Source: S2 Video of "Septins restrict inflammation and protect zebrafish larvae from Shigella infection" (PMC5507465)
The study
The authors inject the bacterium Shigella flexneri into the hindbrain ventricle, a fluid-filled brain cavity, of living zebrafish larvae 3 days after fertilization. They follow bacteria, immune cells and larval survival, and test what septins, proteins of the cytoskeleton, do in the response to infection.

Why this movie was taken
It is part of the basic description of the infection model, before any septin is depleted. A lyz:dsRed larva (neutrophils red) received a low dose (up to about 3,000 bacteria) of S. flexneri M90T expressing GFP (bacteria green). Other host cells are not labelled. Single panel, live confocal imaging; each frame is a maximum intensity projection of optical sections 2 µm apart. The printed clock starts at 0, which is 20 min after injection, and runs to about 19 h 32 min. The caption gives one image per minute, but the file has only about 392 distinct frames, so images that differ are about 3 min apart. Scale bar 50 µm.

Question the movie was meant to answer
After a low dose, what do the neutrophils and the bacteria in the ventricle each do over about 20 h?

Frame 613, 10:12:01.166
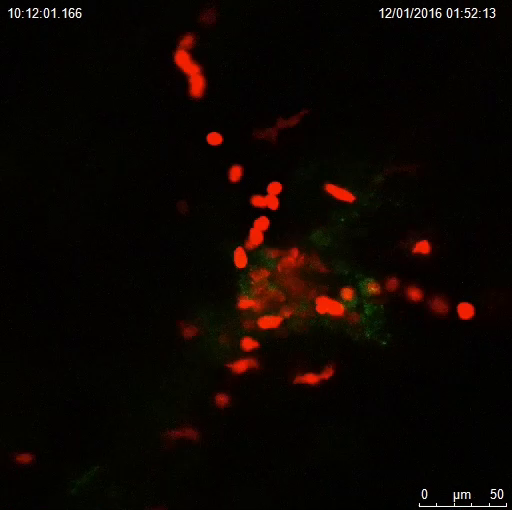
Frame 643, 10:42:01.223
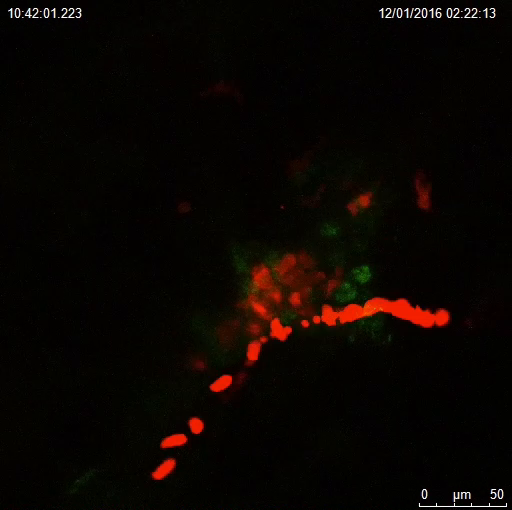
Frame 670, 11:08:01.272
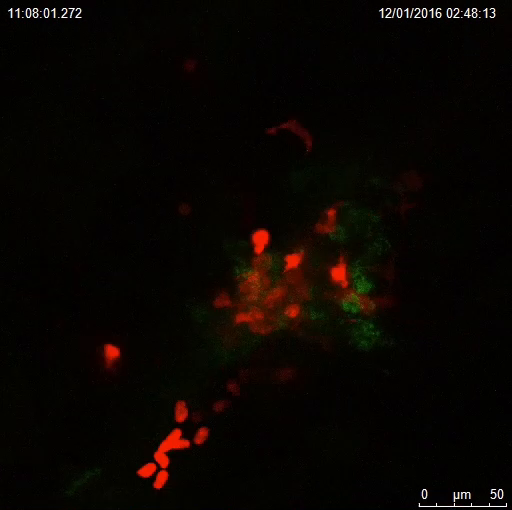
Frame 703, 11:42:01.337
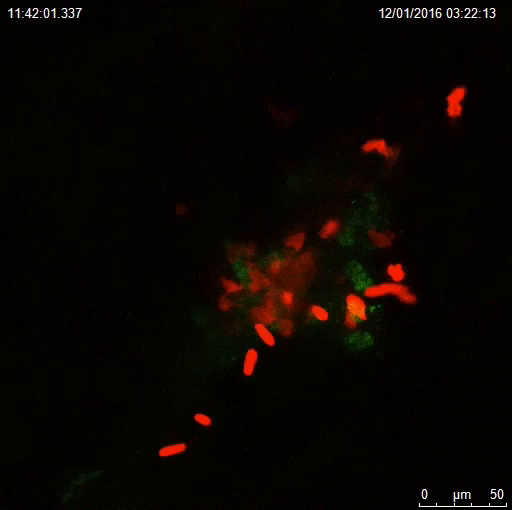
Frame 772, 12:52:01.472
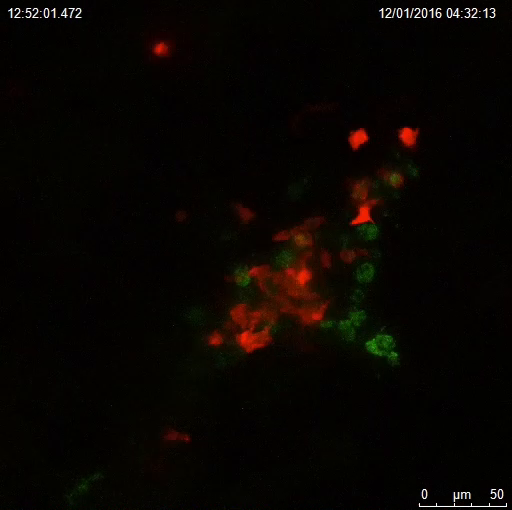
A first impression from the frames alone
Dispersed flank bacteria become ring-shaped, cell-sized bodies while visible GFP rises amid neutrophils. Seen: scattered rods give way from about 9:26 to granular bodies about 8 to 15 µm across, without dsRed. One is a clear ring at 12:52, and flank GFP rises several-fold by 13 h. One moved about 10 µm and back. Known: Shigella replicates in macrophages and some non-immune cells in zebrafish. Inference: unlabelled cells, probably macrophages, may gather bacteria and become a protected niche. Alternatives are clumps or neutrophils that lost dsRed.

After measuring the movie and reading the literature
Bacteria-filled unlabelled cells appear, then mostly fade
Beside a neutrophil swarm in one infected fish brain, scattered bacteria give way after about 9 hours to a few cell-sized packets without the neutrophil label, most likely infected macrophages or their remains, most of which fade from view by about 17.5 hours.

No test available here can name the host cell: there is no macrophage, membrane or death marker and no 3D stack. What follows is one larva with up to 4-5 segmented flank objects at a time.

What the first reader saw is there. Loose bacteria on the right flank at about 8 h are replaced from about 8.7 h by rounded granular bodies, plainly cell-sized by 10 h. An isolated one measures 10-12 by 8-9 µm, the corner one 15-18 µm long. At frames 771-779 the latter is a ring around a dark hole that changes shape within minutes. At frame 771, 4 of 4 objects carry about the red that GFP alone gives in frame 1. Some later objects read redder where neutrophils overlap, so trace dsRed is not excluded.

The rise is real in the pixels but means less than it seems. Thresholded flank green rises about sevenfold. With bleed subtracted and no threshold it rises about 2.5-fold while the core falls, and the centre total is level from 7.7 to 13.3 h; from its 8.4 h minimum it rises 37%. The corner body also brightens, with mean 44 to 66, partly while touching a satellite. Modest growth, entry into focus and packing cannot be separated.

Similar bodies occur in 3 of 3 other dsRed/GFP movies, S7 on the overview only. The authors call them dying infected macrophages in the S6 and S7 captions, also without a macrophage label. Their 2013 paper filmed bacteria multiplying in a macrophage that died and was eaten by neutrophils. I favour infected, dying macrophages at about 60%. S1, which does label macrophages, does not clearly show the matching late flank.

One caution: in S3, 1 of 2 round, bacteria-filled red cells watched loses its red between frames 281 and 285 and persists as a green ball. Lack of dsRed alone does not identify a macrophage. Two S2 bodies followed back by eye, every few frames, showed no red precursor, which weakens this rival but does not exclude it.

The niche claim is weak. Flank GFP falls to 27k by 17.5 h, leaving about two bright bodies; macrophage ablation worsened survival without changing counts, although it does not test these bodies. I did not follow a whole body being engulfed, so clearance by neutrophils is inferred. Fig 1E stops at 11 h, so this late phase is unplotted, but the biology is known.

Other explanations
1. Lysed neutrophils that lost dsRed, about 25%. For: in S3, 1 of 2 round GFP-filled red cells watched loses its red between frames 281 and 285 and stays a green ball of the same size; the other keeps its red. Against: the two S2 bodies I followed back by eye, sampled every few frames, arise from green patches without a seen red precursor. Neutrophils cross those patches, so a missed event is possible.
2. Infected lining or other non-immune cells, about 10%. For: Shigella replicates in some. Against: the bodies are round and at least one moves about 10 µm.
3. Extracellular clumps, about 5%. Against: similar cell-like sizes and a ring with a changing hole; not excluded for the smaller satellite.
4. For the rise: projection, focus or tissue drift versus growth. Not separable; a faint lower-left patch vanishes near 13.3 h, so the view does shift or change.

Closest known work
Nearest: PMC3764221 (opened by passages): GFP-Shigella proliferate in a macrophage that dies and is engulfed by dsRed+ neutrophils; the same in muscle cells. Same process, earlier times, other sites.
PMC5507465 (source, opened by passages): names the same class of cell in S6/S7. Left as new: only the late timing, size and a GFP curve in the S2 larva.
PMC10582909 (opened by passages): macrophages as preferred niche of persistent Shigella in zebrafish, over days, other serotypes.
PMC6010348 and PMC5501683 (search openings only): macrophages protecting a fungus, or supporting Burkholderia growth; analogous only.

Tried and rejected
Frozen kept frames: not found, consecutive kept frames all differ, though this cannot tell compression noise from new images. dsRed bleed as the source of green: rejected by red exclusion and unmixing. The 7-fold rise as a measure of growth: rejected. Whole-field unmixed sum: too noisy, negative late. Pixels with R above 200 were set to zero, so bacteria inside bright neutrophils are not counted in the unmixed totals. Block registration for drift: inconsistent, up to 7 px, because cells move. Body tracks jump on merging; only isolated stretches were used. Not run: frame-by-frame back-tracing of every body for a red precursor; S1 channel unmixing; segmentation of bodies in S3, S6 and S7.

